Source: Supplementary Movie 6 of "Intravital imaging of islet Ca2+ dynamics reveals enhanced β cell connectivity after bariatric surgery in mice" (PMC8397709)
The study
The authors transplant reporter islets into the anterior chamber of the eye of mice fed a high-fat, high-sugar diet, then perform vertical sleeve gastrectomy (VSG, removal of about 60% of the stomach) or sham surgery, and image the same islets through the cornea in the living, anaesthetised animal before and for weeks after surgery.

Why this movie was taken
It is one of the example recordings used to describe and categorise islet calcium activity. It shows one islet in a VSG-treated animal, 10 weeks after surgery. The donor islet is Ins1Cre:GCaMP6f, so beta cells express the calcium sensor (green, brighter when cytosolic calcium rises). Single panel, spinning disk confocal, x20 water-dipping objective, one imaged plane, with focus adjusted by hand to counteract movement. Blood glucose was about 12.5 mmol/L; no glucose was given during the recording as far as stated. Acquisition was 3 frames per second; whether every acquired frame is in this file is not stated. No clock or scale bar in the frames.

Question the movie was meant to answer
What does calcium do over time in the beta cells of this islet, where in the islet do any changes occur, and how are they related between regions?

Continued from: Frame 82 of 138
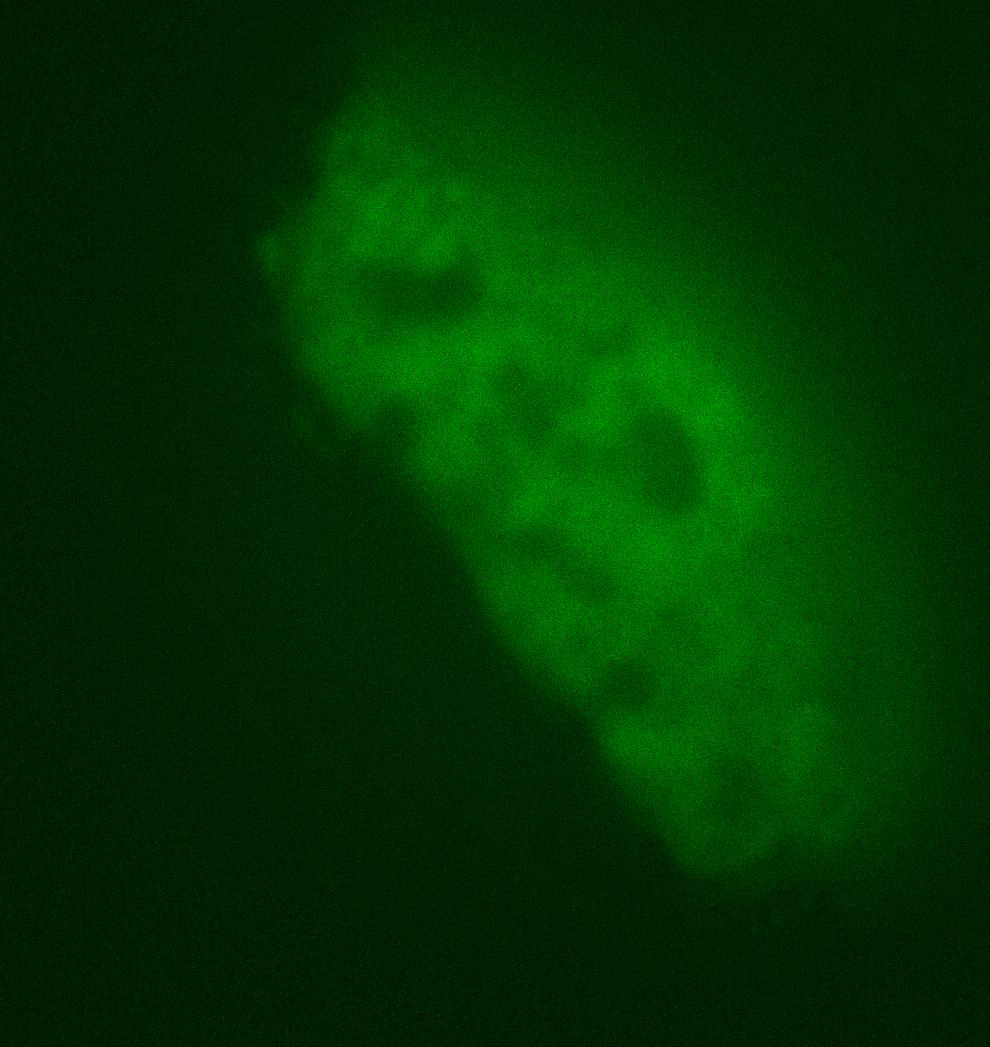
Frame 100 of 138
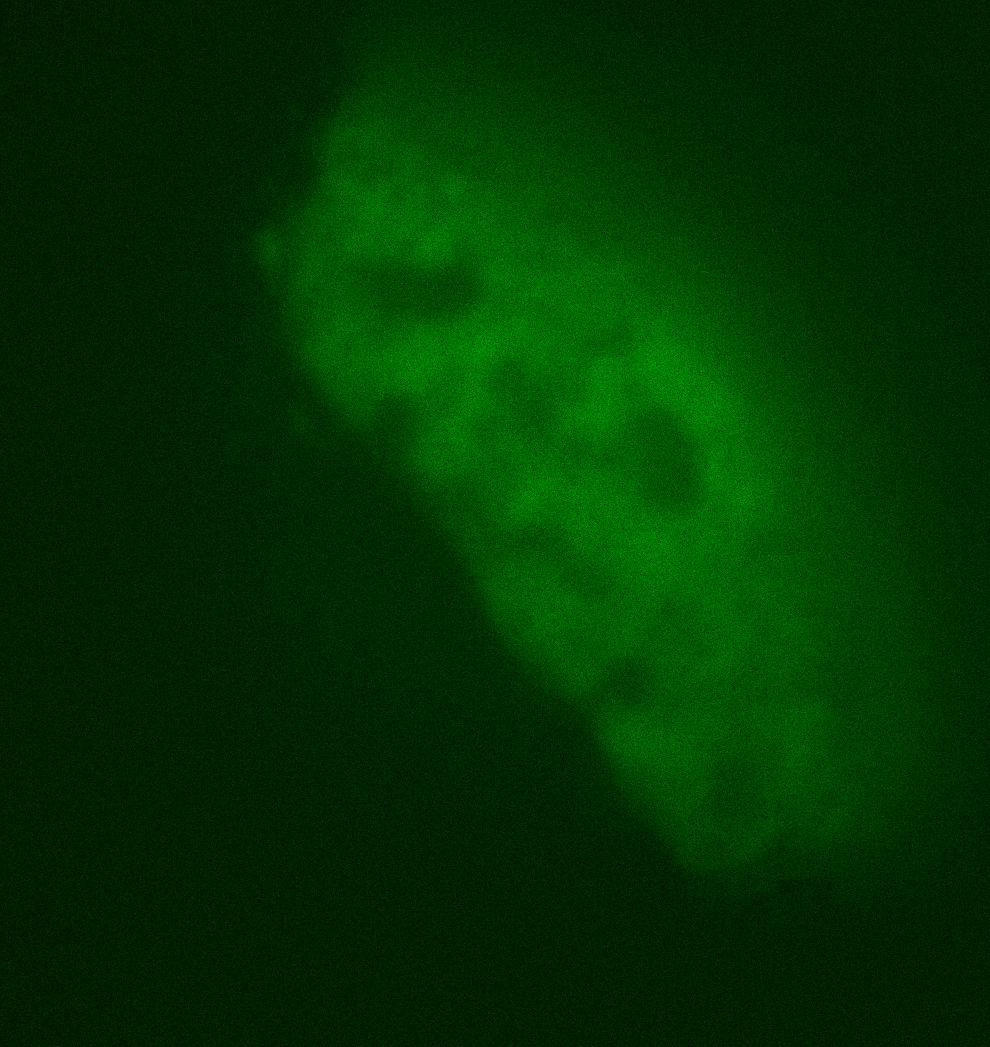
The beta cells remain in the quiet interval, with no new wave, while the last excess calcium is slowly cleared. From frame 82 to 100 GCaMP6f sinks smoothly in every region, most where recovery came last: the lower end from about 1.3 to 1.1 times its initial quiet level, the gap's surroundings from about 1.2 to 1.1. Below the cleft it is already almost back to baseline. The gap rim's slight lead is therefore partly unfinished recovery. Bleaching is an unlikely cause, because the signal is sinking toward the level it had before the first rise rather than below it.

The frame-to-frame fluctuation has shrunk to about 1% or less, in keeping with cells that have stopped firing. This shared silence, at least six seconds here if no frames were dropped, suggests that the coupled cells are resting together. Gap junctions can hold excitable cells quiet as well as spread firing: in mouse islets, enough inexcitable cells suppress the whole through coupling (PMC5040430). Open K-ATP channels, and probably a slow potassium current left by the preceding calcium load, would keep them below threshold. Where the next rise will start cannot yet be told.

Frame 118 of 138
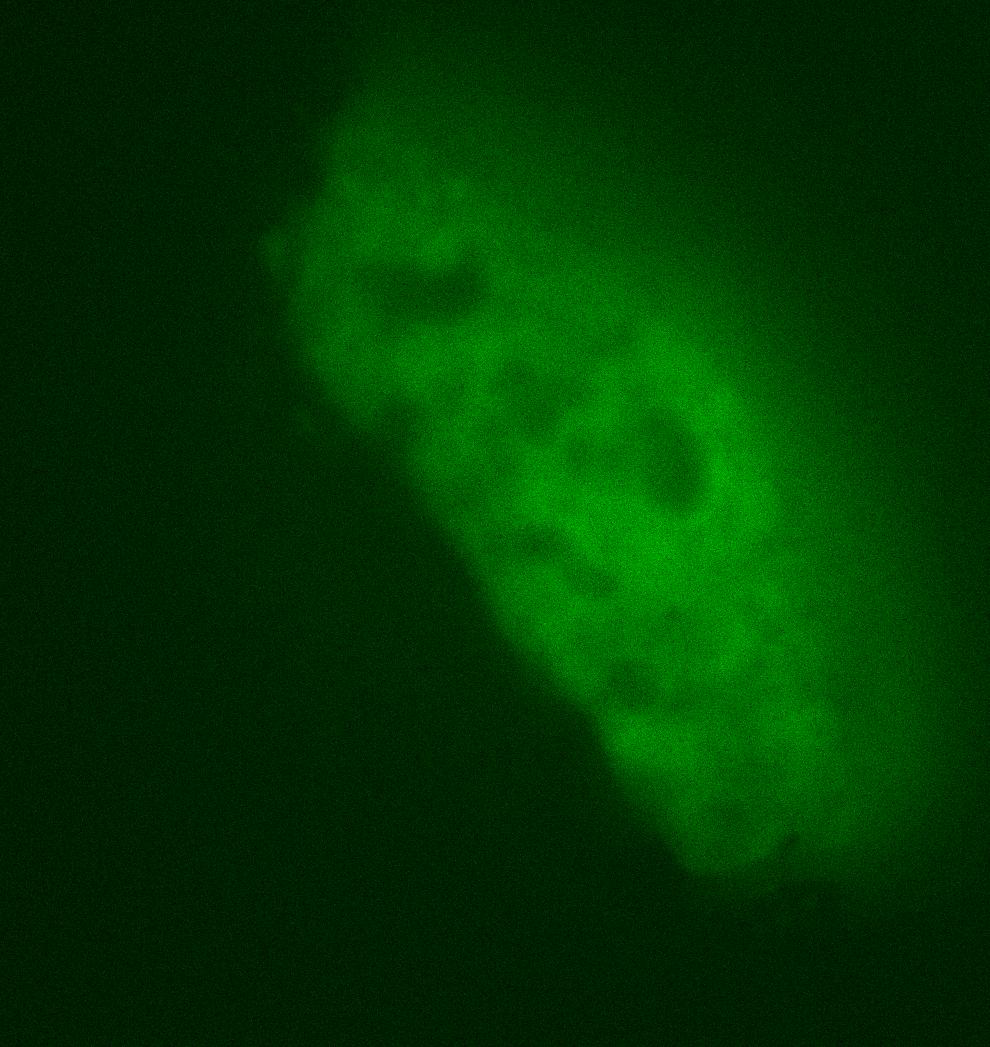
The beta cells have ended their silence with a second calcium rise, which starts at the outer side of the lower end and is moving up the islet. Through frame 112 GCaMP6f only drifts down. A faint gain appears beside the lower tip at frames 113 and 114. At frame 115 the lower end is up by about 35 to 45% while the centre is flat. The lower middle follows at frame 116 and the tissue around the large gap at 117. By frame 118 the lower half is about 50 to 70% above its quiet level, the cells level with the upper edge of the gap have begun to rise, and the pole has not. The orderly advance makes focus an unlikely cause, although the clefts look crisper at frame 118.

This wave crosses the lower half in one direction, whereas the first began in the lower middle and spread both ways, so the initiating site has moved. In three-dimensional recordings of isolated mouse islets, wave-starting cells likewise changed position between oscillations (PMC11820133). The slow potassium brake has probably decayed, letting the most excitable cells fire and depolarise neighbours through gap junctions. The lower end, last to recover, is now first to fire. The two onsets lie about 103 frames apart, some 34 seconds if none were dropped.

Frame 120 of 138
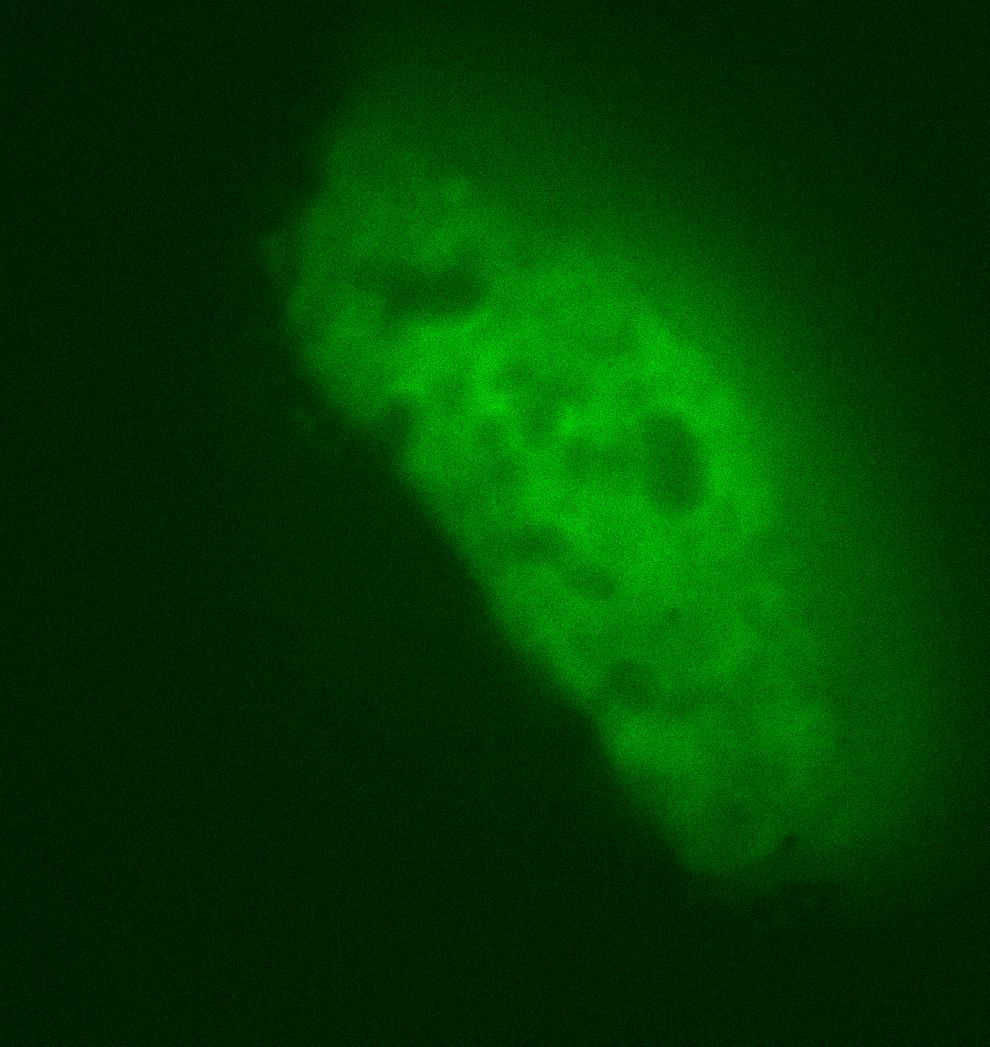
The second calcium wave is advancing through the centre toward the upper pole, following the same route through this half of the islet as the first. At frame 119 GCaMP6f gains mainly in the beta cells around the large gap and just beyond it, while the band below the upper cleft rises only a little. By frame 120 that band and the outer flank between cleft and gap are strongly bright, and the cells beside the cleft have begun to rise; the pole beyond lags. The gap and cleft keep their outlines and the lower end gains nothing more, so refocusing is an unlikely cause.

Each newly depolarised group probably brings its neighbours to threshold through gap junctions, so the front crosses the centre in a few frames. The repeated order suggests a stable pattern of coupling or excitability in the upper half, although two events are few. The lower end's early plateau fits its having joined first.

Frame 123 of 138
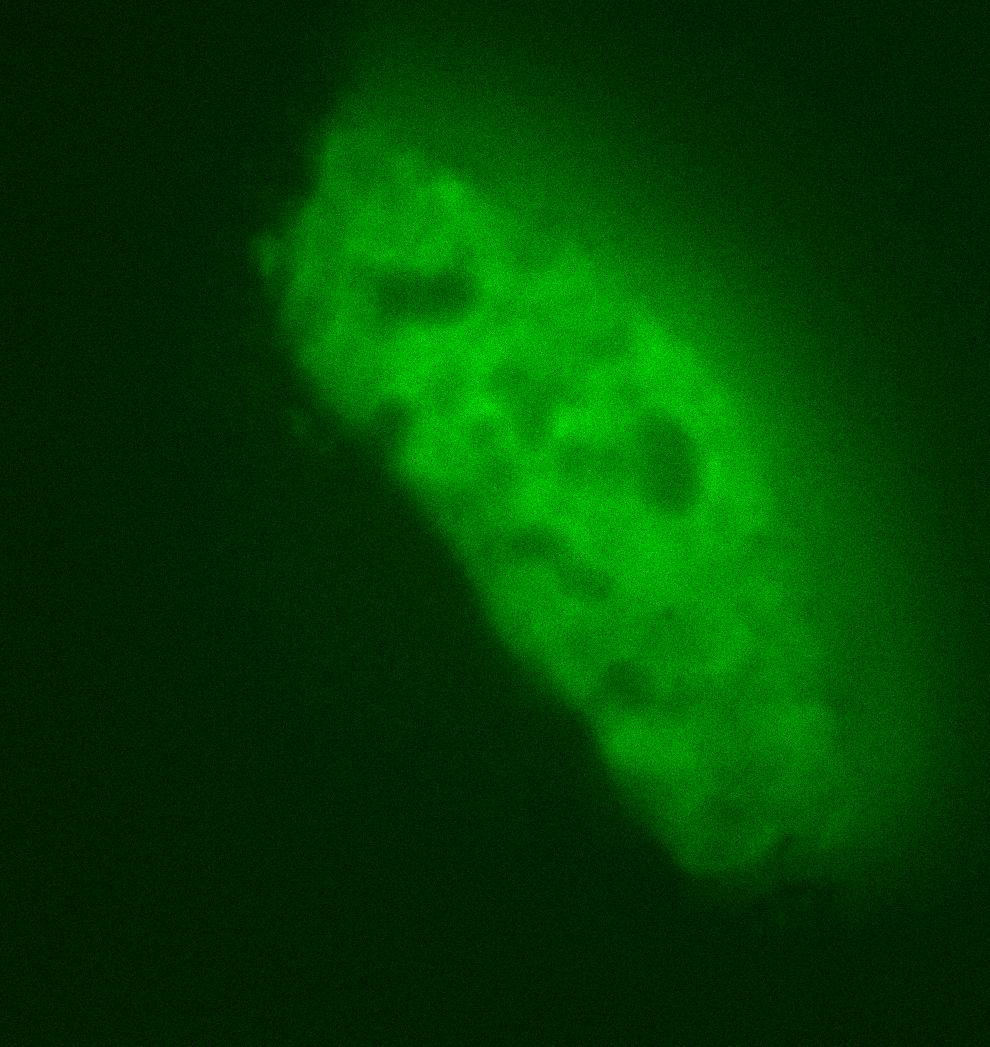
The second wave has reached the beta cells of the upper pole, so calcium is now raised from the lower end to the pole at once. At frame 121 GCaMP6f changes little beyond a slight gain in the pole. At frames 122 and 123 the cells above and beside the cleft brighten strongly, to about 1.75 times their quiet level. The gap's surroundings stay high, and the lower end, already active, gains a further 10 to 15%. The pole's edge also sharpens, so refocusing may exaggerate its gain, but the rise there is far larger than the shared increase elsewhere.

From the lower end to the pole the wave has taken five to six frames, a little under two seconds. The pole follows the gap region by about three frames, as it did in the first event. That supports a repeatable route through the upper half, probably set by gap-junction coupling and the time each group needs to reach firing threshold. As in the first event, every region takes part to a similar degree; what differs is where the wave began.

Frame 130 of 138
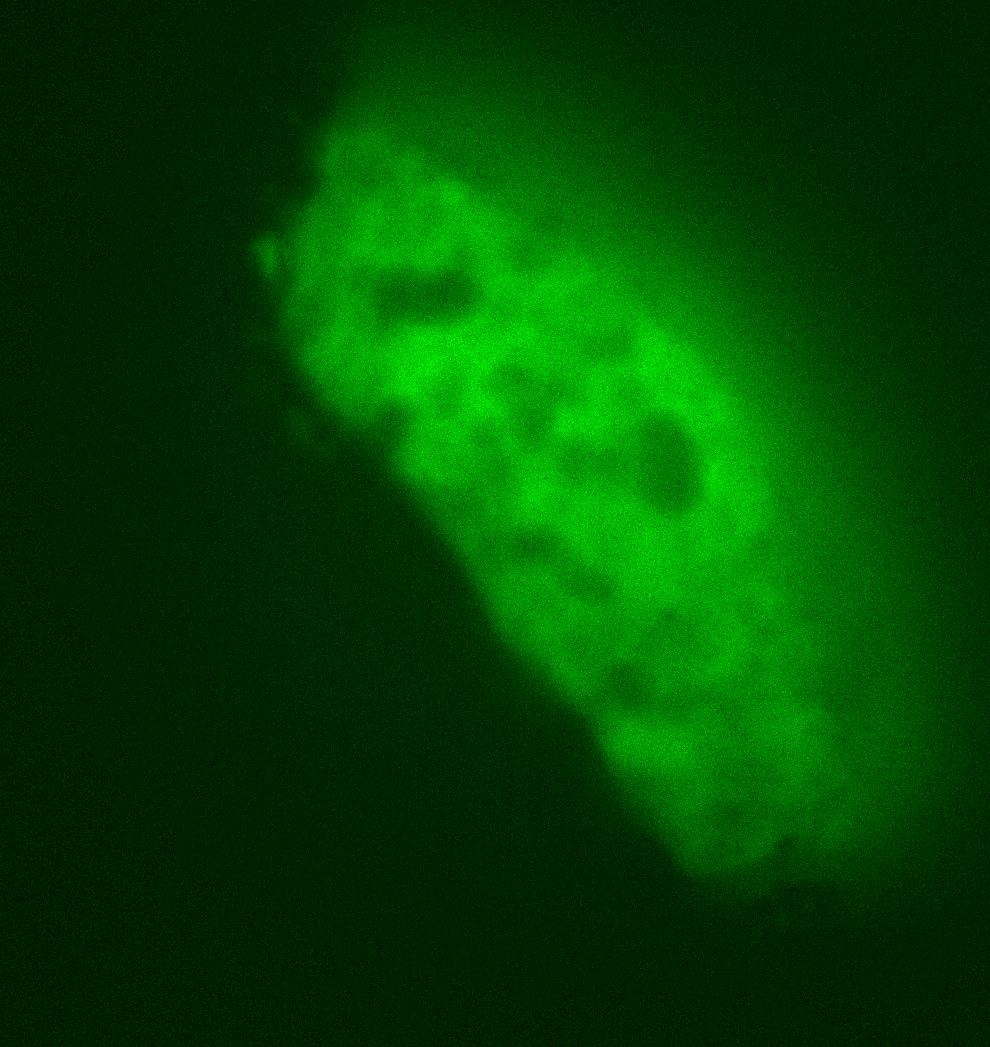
The beta cells enter the slower second phase of the calcium rise throughout the islet, before any recovery. GCaMP6f softens slightly in the upper half around frames 124 and 125, then steps up in every region at frame 127 and climbs on to frame 130. The band below the cleft and the tissue around the gap reach about 2.1 times the quiet level, the pole about 2.0 and the lower end about 2.2. So sudden and general a step at frame 127 may include a small focus or position change, but the higher level lasts, so the climb is probably real.

The first event behaved similarly: a fast wave to about 1.7 times the quiet level in all regions, then a slower, shared build-up. Its recurrence suggests a property of the response rather than an artefact. These cells probably keep admitting calcium faster than pumps remove it until the two come into balance, with sensor kinetics and possibly internal stores also shaping the climb. The lower end joins in this phase as it did before, so the regions share both the wave and the build-up.

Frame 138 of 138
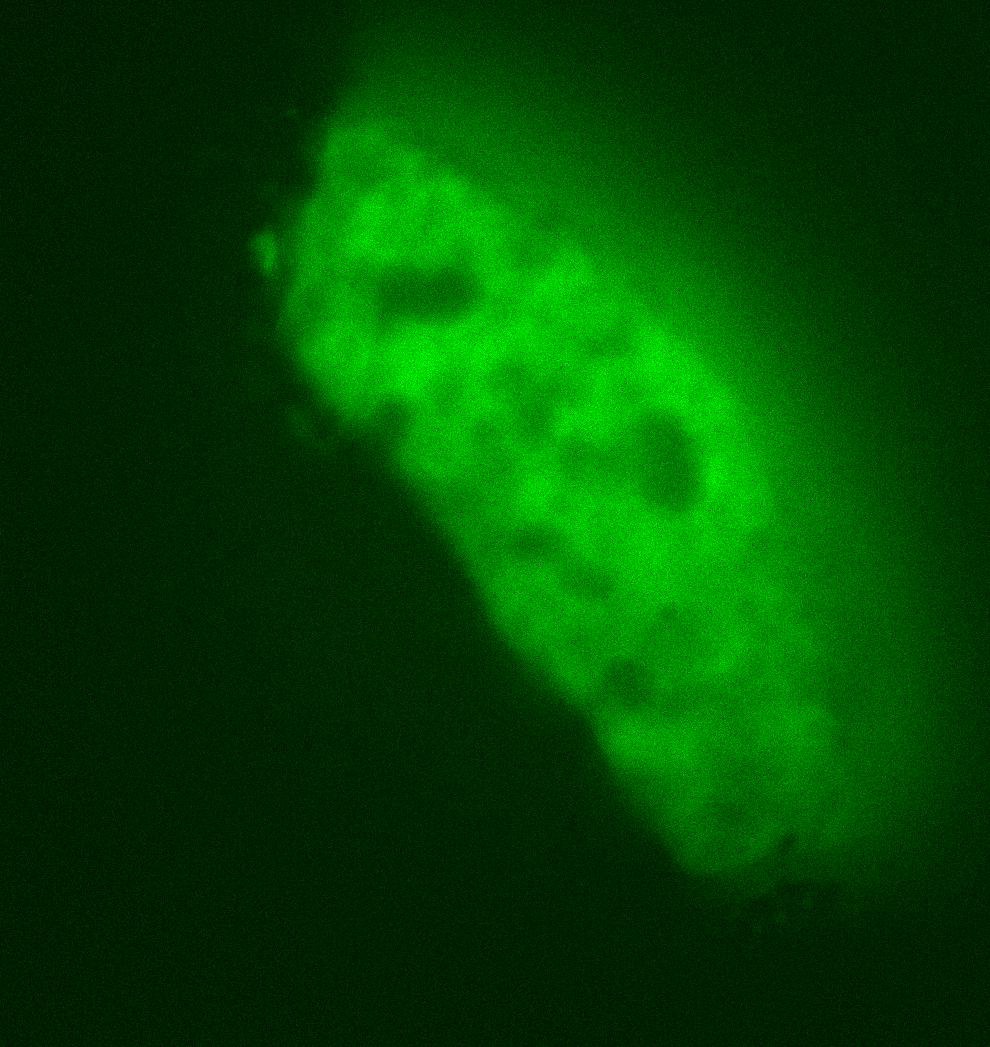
The beta cells end the recording on a high, nearly level calcium plateau from the lower end to the upper pole, with no recovery begun. From frame 130 to 138 GCaMP6f rises most above and beside the cleft, from about 2.0 to 2.2 times the quiet level, while the centre, the gap's surroundings and the lower end gain only a few percent. The pole, recruited last, is thus completing the slow build-up that the other regions have nearly finished, much as it caught up late in the first event. Its margin looks slightly crisper, so focus may contribute.

The islet has therefore shown two prolonged events separated by shared silence. Each sweeps the whole islet within two seconds, then builds to about twice the quiet calcium signal everywhere. The first spread both ways from the lower middle and the second ran from the lower end to the pole. This fits one coupled network in which the starting site can move, rather than independent patches. The second event's duration is unknown, and one islet cannot show whether VSG shaped this pattern.

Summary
In this islet, beta cells turn glucose metabolism into electrical activity. K-ATP channels close, voltage-gated channels admit calcium, and gap junctions probably carry depolarisation between neighbours. Times assume 3 frames per second with none dropped.

After a quiet start, GCaMP6f rises first in the lower middle, near the inner margin, at frame 11 (about 3 s). It spreads both ways, taking in the lower end by frame 13 and the upper pole by frame 16 (5 s). Every region reaches about 1.7 times its quiet level quickly, then climbs more slowly to a plateau of about 2.2 times. Recovery begins beside and below the upper cleft at about frames 45 to 50 (15 to 16 s). It passes to the pole by frame 59, the large gap by frame 62 and the lower end last, at frames 70 to 74 (23 to 24 s).

A shared quiet interval follows, in which the remaining calcium excess slowly clears. A second rise appears at the outer side of the lower end at frames 113 to 114 (about 37 s), reaches the pole by frames 122 to 123, builds up again, and is still high at frame 138 (46 s).

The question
Beta-cell calcium rises in two prolonged events, each engaging the whole imaged islet to a similar proportional degree, with silence between them. Both begin as waves that cross in about one to two seconds. The first spreads both ways from the lower middle; the second runs one way, from the lower end to the pole. The regions therefore act as one coupled network, closer to travelling waves than to independent patches. Ending is less synchronous: half-recovery takes about seventeen frames (nearly 6 s) to pass from the band below the cleft to the lower end. The response thus lasts about 13 s in that band and 19 s in the lower end.

The movie answers the question well for one plane. It does not give the three-dimensional origins, single-cell links, the regularity of the rhythm or the second recovery. The lower tip's dimness is a matter of raw signal, not of a weak response. Movement and manual refocusing limit small, single-frame comparisons. Without a control, the pattern cannot be attributed to VSG.

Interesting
The initiating site moves between events, and the region that recovered last is the first to fire again. I am confident of the order in this plane, less so of the true origin. A fixed pacemaker would not do this. In three-dimensional recordings of isolated mouse islets, wave-starting cells also changed location between oscillations (PMC11820133), perhaps with local metabolic drive. Long volumetric recordings in the eye would show whether late recovery predicts the next start.

Recovery does not retrace recruitment: cells below the cleft fall before the later-recruited pole, and the lower end falls last. Starts and ends also took different routes in mouse pancreas slices (PMC3855743). Local potassium currents or calcium clearance may set the ending, while gap junctions synchronise the start. I am confident of the sequence but have only one recovery. Mapping repeated events before and after partial gap-junction block would test the cause.

Both events rise in two phases, a fast wave and then a slow, islet-wide build-up, and the first plateau flickers by a few percent in each region, far more than in the silence. The build-up could reflect continued entry, sensor kinetics or store calcium; the flicker may be rapid bursts sampled too slowly. I am sure of the phases, not of the causes. Faster combined voltage and calcium imaging would separate them.

